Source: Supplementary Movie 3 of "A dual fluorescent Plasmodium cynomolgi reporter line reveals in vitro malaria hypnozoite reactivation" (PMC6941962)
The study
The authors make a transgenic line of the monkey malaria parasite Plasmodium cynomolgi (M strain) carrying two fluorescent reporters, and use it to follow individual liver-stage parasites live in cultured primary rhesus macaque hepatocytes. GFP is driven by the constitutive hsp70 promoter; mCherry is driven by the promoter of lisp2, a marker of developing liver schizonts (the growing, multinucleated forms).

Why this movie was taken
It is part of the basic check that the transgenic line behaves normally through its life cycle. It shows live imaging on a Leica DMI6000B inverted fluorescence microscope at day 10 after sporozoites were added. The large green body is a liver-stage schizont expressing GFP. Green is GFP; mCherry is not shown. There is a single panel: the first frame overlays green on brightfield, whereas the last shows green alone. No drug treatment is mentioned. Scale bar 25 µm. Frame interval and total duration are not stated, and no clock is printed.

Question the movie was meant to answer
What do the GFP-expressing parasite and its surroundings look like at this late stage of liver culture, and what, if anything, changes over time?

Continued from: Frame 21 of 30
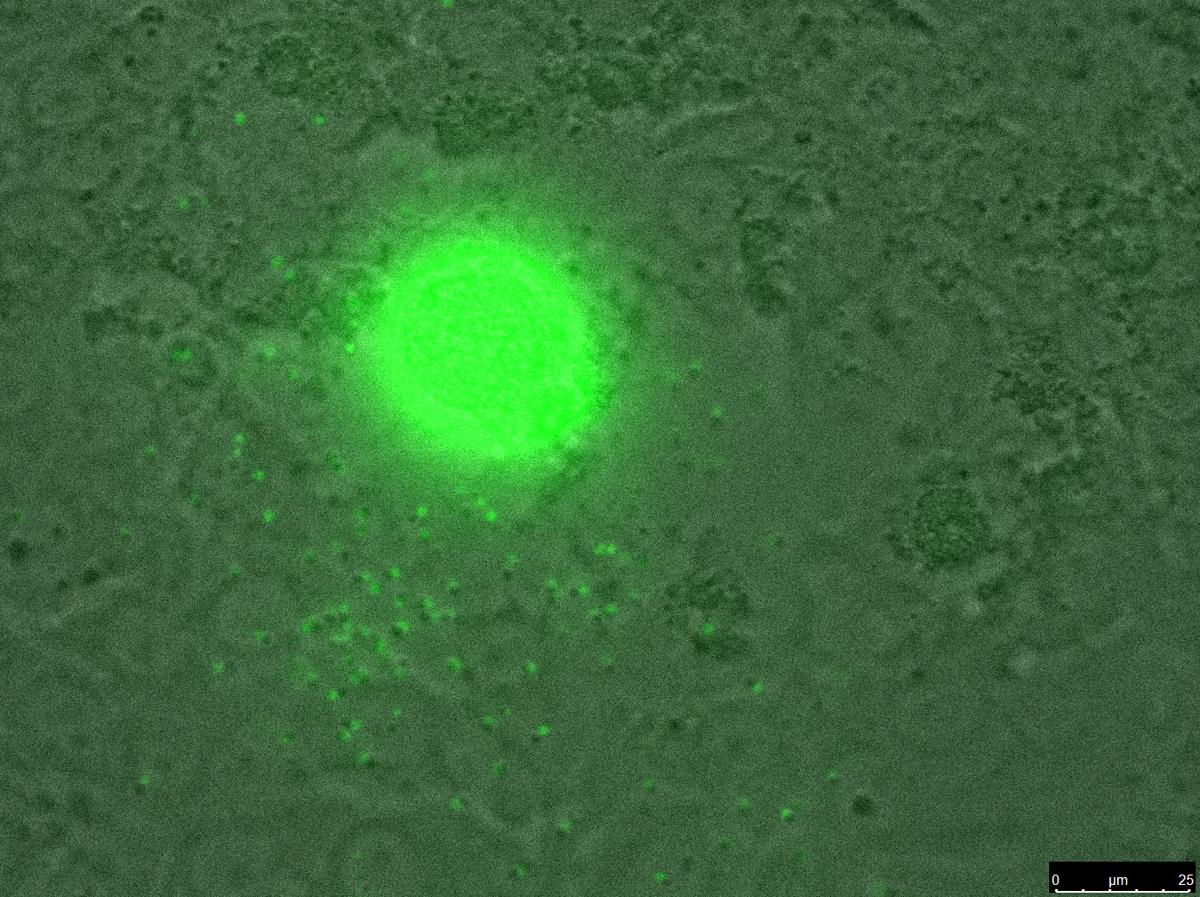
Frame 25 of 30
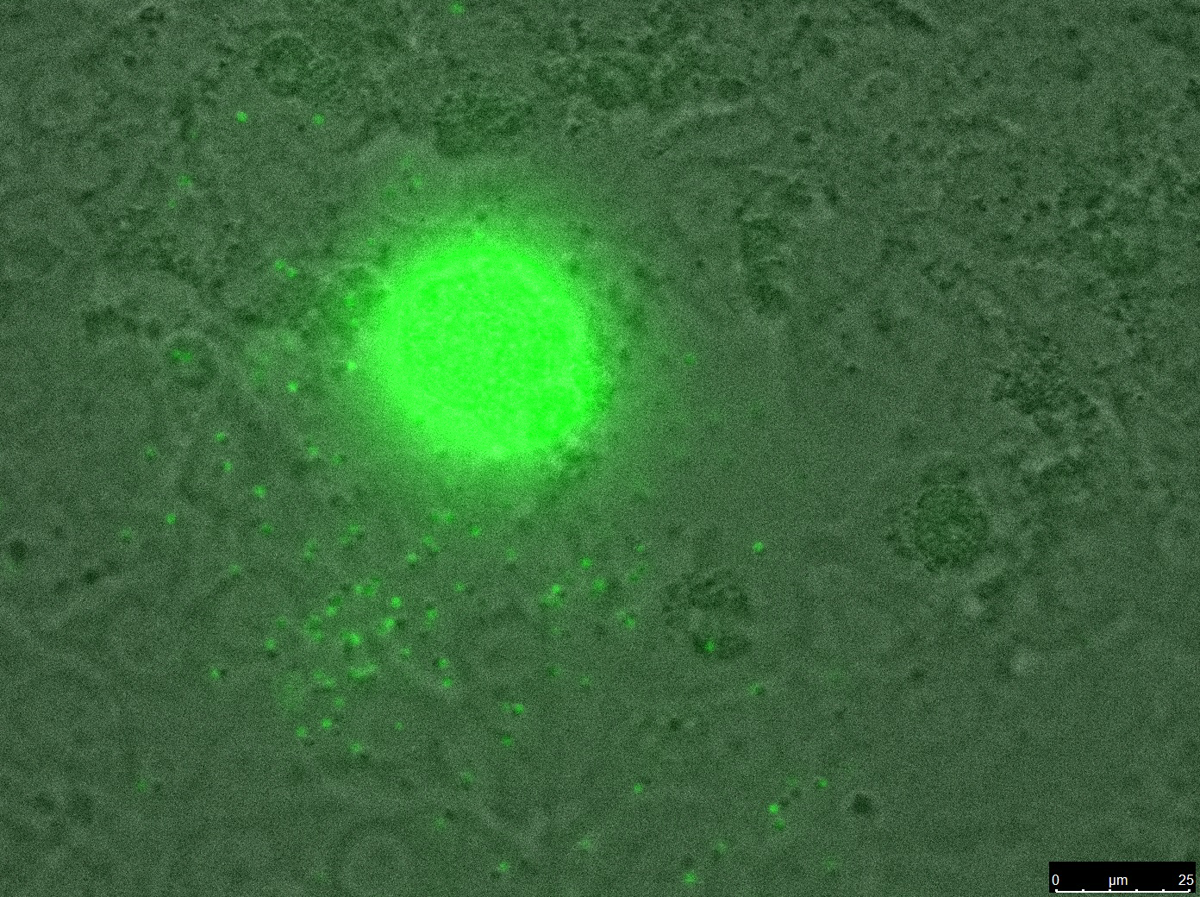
The small bodies continue their local jostling, while the schizont keeps its contents. A body on the flank nearest the patch steps one way, then turns and doubles back, ending only 3–4 µm from its start. Two others that sat about 2 µm apart swing around each other, then separate to about 5–6 µm, so they were neighbours, not a dividing or fused particle.

The bodies fall into two groups. About one in eight hardly moves, including two beyond the far side of the parasite, and these are probably stuck to cells or substrate. The rest share similar mobility, even one lying over a granular hepatocyte region, which shifts 3–4 µm. Similar mobility in different places suits particles of one size loose in fluid better than organelles in crowded cytoplasm. The paired outward moves seen earlier do not grow into a general outflow.

The dense patch rearranges but stays beside the parasite, and a lone body beyond it brightens, probably by entering focus. With the schizont's size, margin and GFP signal unchanged, there is no evidence of rupture.

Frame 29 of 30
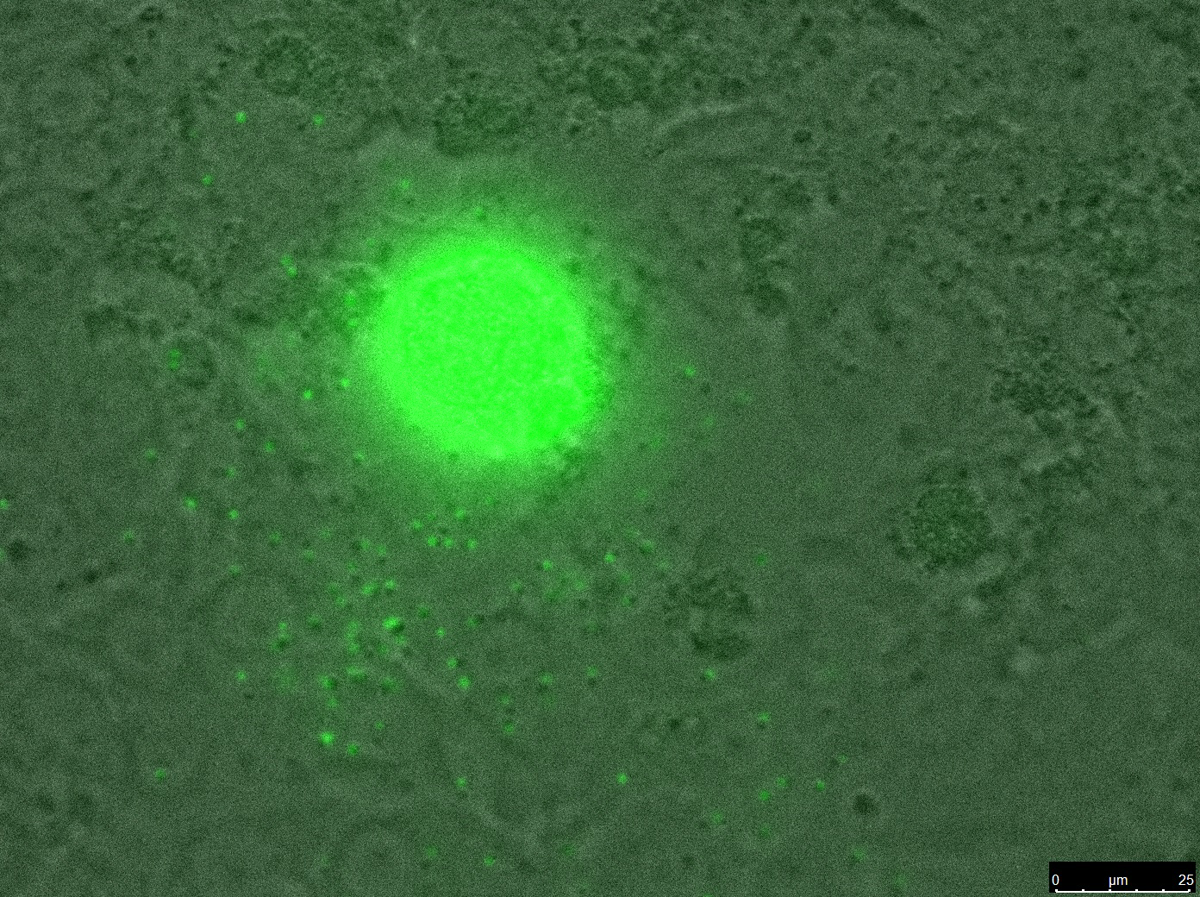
The small bodies go through another round of crowding and loosening, while the schizont remains closed. In the patch, two bodies about 4 µm apart draw together and then overlap as one brighter spot that persists to the end of this interval. Lower down, a second pair closes stepwise from about 4–5 µm until it can no longer be resolved. Earlier overlaps came apart, so stacking in depth is likelier than fusion.

Between patch and parasite, several bodies gather and then spread into a loose row a few micrometres apart. The number near the parasite does not rise, which argues for rearrangement of bodies already there rather than an outward burst. Two bodies beyond the parasite's opposite flank remain almost fixed, supporting attachment and excluding flow through the whole culture. The patch is now a little looser than at the start, by about the amount that free diffusion would produce.

The schizont's size, margin and GFP signal hold, so it retains its contents. Its brightfield grain has kept drifting away from its starting pattern while nearby dark granules stay put, which fits contents slowly moving inside the sac, with a focus change still possible.

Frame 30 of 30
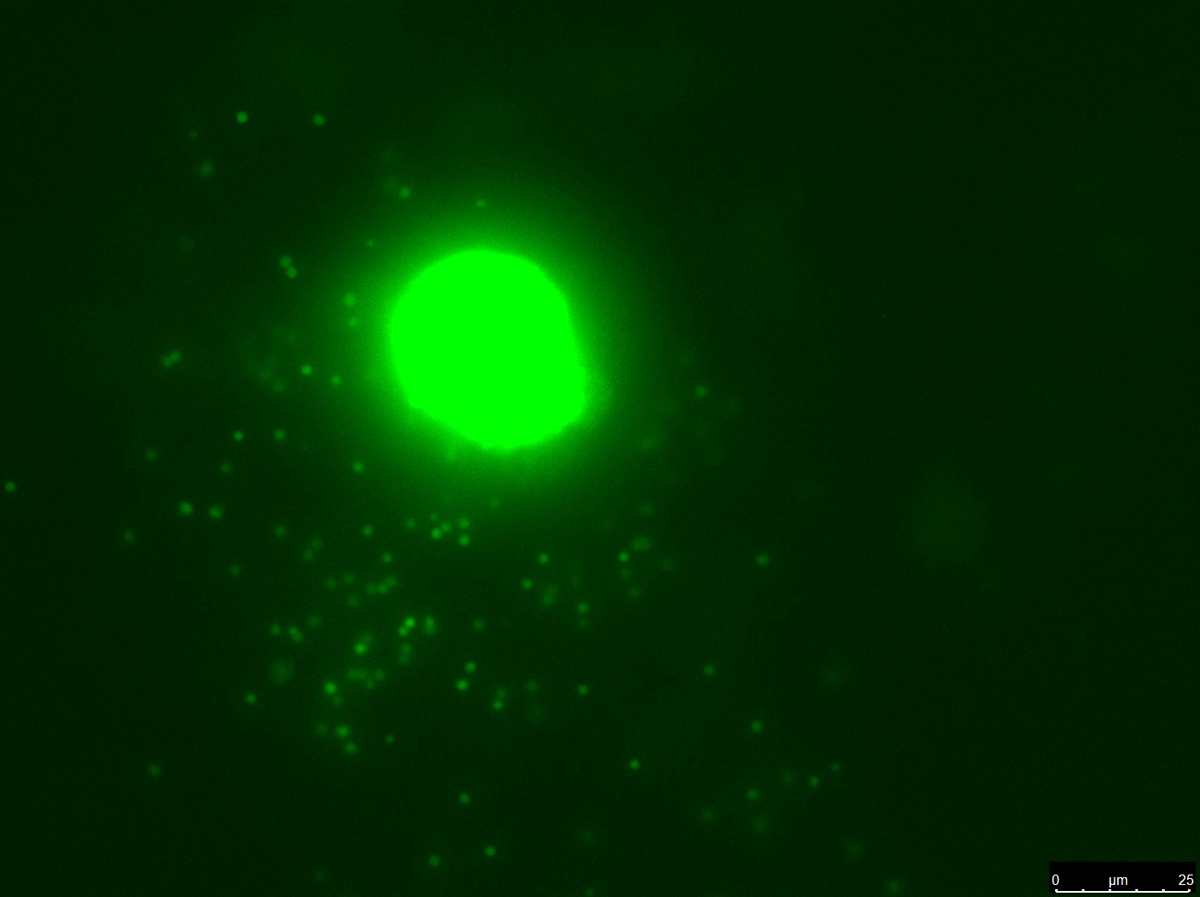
The schizont ends the movie intact, with the small bodies still rearranging around it. Its GFP-filled cytoplasm forms one mass, about 32 by 38 µm where the signal saturates, with a shoulder at the pole where brightfield had shown the dark granular mass. The apparent shrinkage and loss of internal texture come from removing the brightfield overlay, not from emptying, and this view alone cannot show whether merozoites lie inside.

Mobility remains uneven. Two bodies at the far upper edge of the group and a close pair beside the parasite hardly move, so the culture has not drifted. Others shift about 3–5 µm, the loose row near the margin draws into a tighter cluster, and the brightest overlapping spot in the patch gives way to two close bodies, so it was most likely a chance overlap. Passive diffusion beside a few attached bodies fits this better than outflow.

GFP alone shows sharp bodies of similar size, about 1.5–2 µm, among blurred ones, supporting a spread in depth. A granular hepatocyte region away from the parasite gives only a faint haze without bright points, several times weaker than the bodies. Host autofluorescence is therefore a poor explanation, and these are most likely merozoites shed earlier. No rupture or release was visible in this movie.

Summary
A *P. cynomolgi* sporozoite that does not become dormant grows inside a hepatocyte into a multinucleated schizont, which eventually divides into thousands of merozoites that leave to infect red cells. Hsp70-driven GFP reports living, expressing parasite cytoplasm without identifying its stage. At day 10, this schizont is about 32 by 38 µm in GFP, and from frame 1 to frame 30 it stays in place with unchanged size, margin and strong GFP. Brightfield shows a sac packed with grains about 1 µm across, tapering at one pole beside a dark granular mass. Its apparent shrinkage in frame 30 comes from removal of the brightfield overlay.

About a hundred GFP-positive bodies, roughly 1–2 µm wide, surround it unevenly, and the authors identify them as released merozoites. About one in ten is fixed. The rest take random steps of about 2 µm per frame, and their mean squared displacement grows in proportion to elapsed frames, as in passive diffusion. Runs of 7–10 µm (frames 8–12, 14–18) are no commoner than chance predicts. The dense patch crowds and loosens (frames 14–21, 25–29), spreading only as much as free diffusion would. No outward burst appears. Without a clock, neither speeds nor elapsed time can be given.

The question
The movie clearly shows a large, intact, strongly GFP-positive schizont among hepatocytes without comparable GFP, surrounded by small GFP-positive bodies that are most likely merozoites. What changes is the position of those bodies; their independent motion is clear from frame 2 onward. The release itself is not recorded: the number of bodies does not rise, they show no net outward movement, and no budding merosome is seen. They were probably shed before frame 1, from this parasite or a neighbour. Small parasite-derived vesicles are not excluded, but host autofluorescence is a poor explanation, because hepatocyte granules give only a faint haze. The unknown duration means that later rupture cannot be excluded; in the authors' whole-well movie, bright GFP parasites are most numerous near day 10 and fewer by days 12–14.

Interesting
1. The bodies cluster around one side of the schizont and are nearly absent among the granular hepatocytes on the opposite side (frames 1–30). This favours release from this parasite or a near neighbour over general autofluorescence. Confidence is high for the pattern, moderate for its cause. Merozoite MSP1 and DNA staining, with uninfected and non-transgenic controls, would test it.

2. The mobile bodies share similar mobility and show neither persistence nor confinement over the movie. This suits particles of one size loose in fluid, perhaps over the cells or in the remains of a broken host cell, better than motor-driven organelles. Confidence is high for random motion, moderate for the fluid setting. Timed imaging at short intervals with a host membrane marker would place them and could reveal brief gliding.

3. The grain pattern inside the sac slowly changes over about 25 frames, while hepatocyte granules and the dark mass at its pole do not. The contents may be rearranging as loosely packed merozoites would before exit. Confidence is moderate for the change, low for its cause, since focus within a thick body could contribute. Unsaturated confocal imaging with a merozoite membrane marker and a vacuole membrane marker would test it.

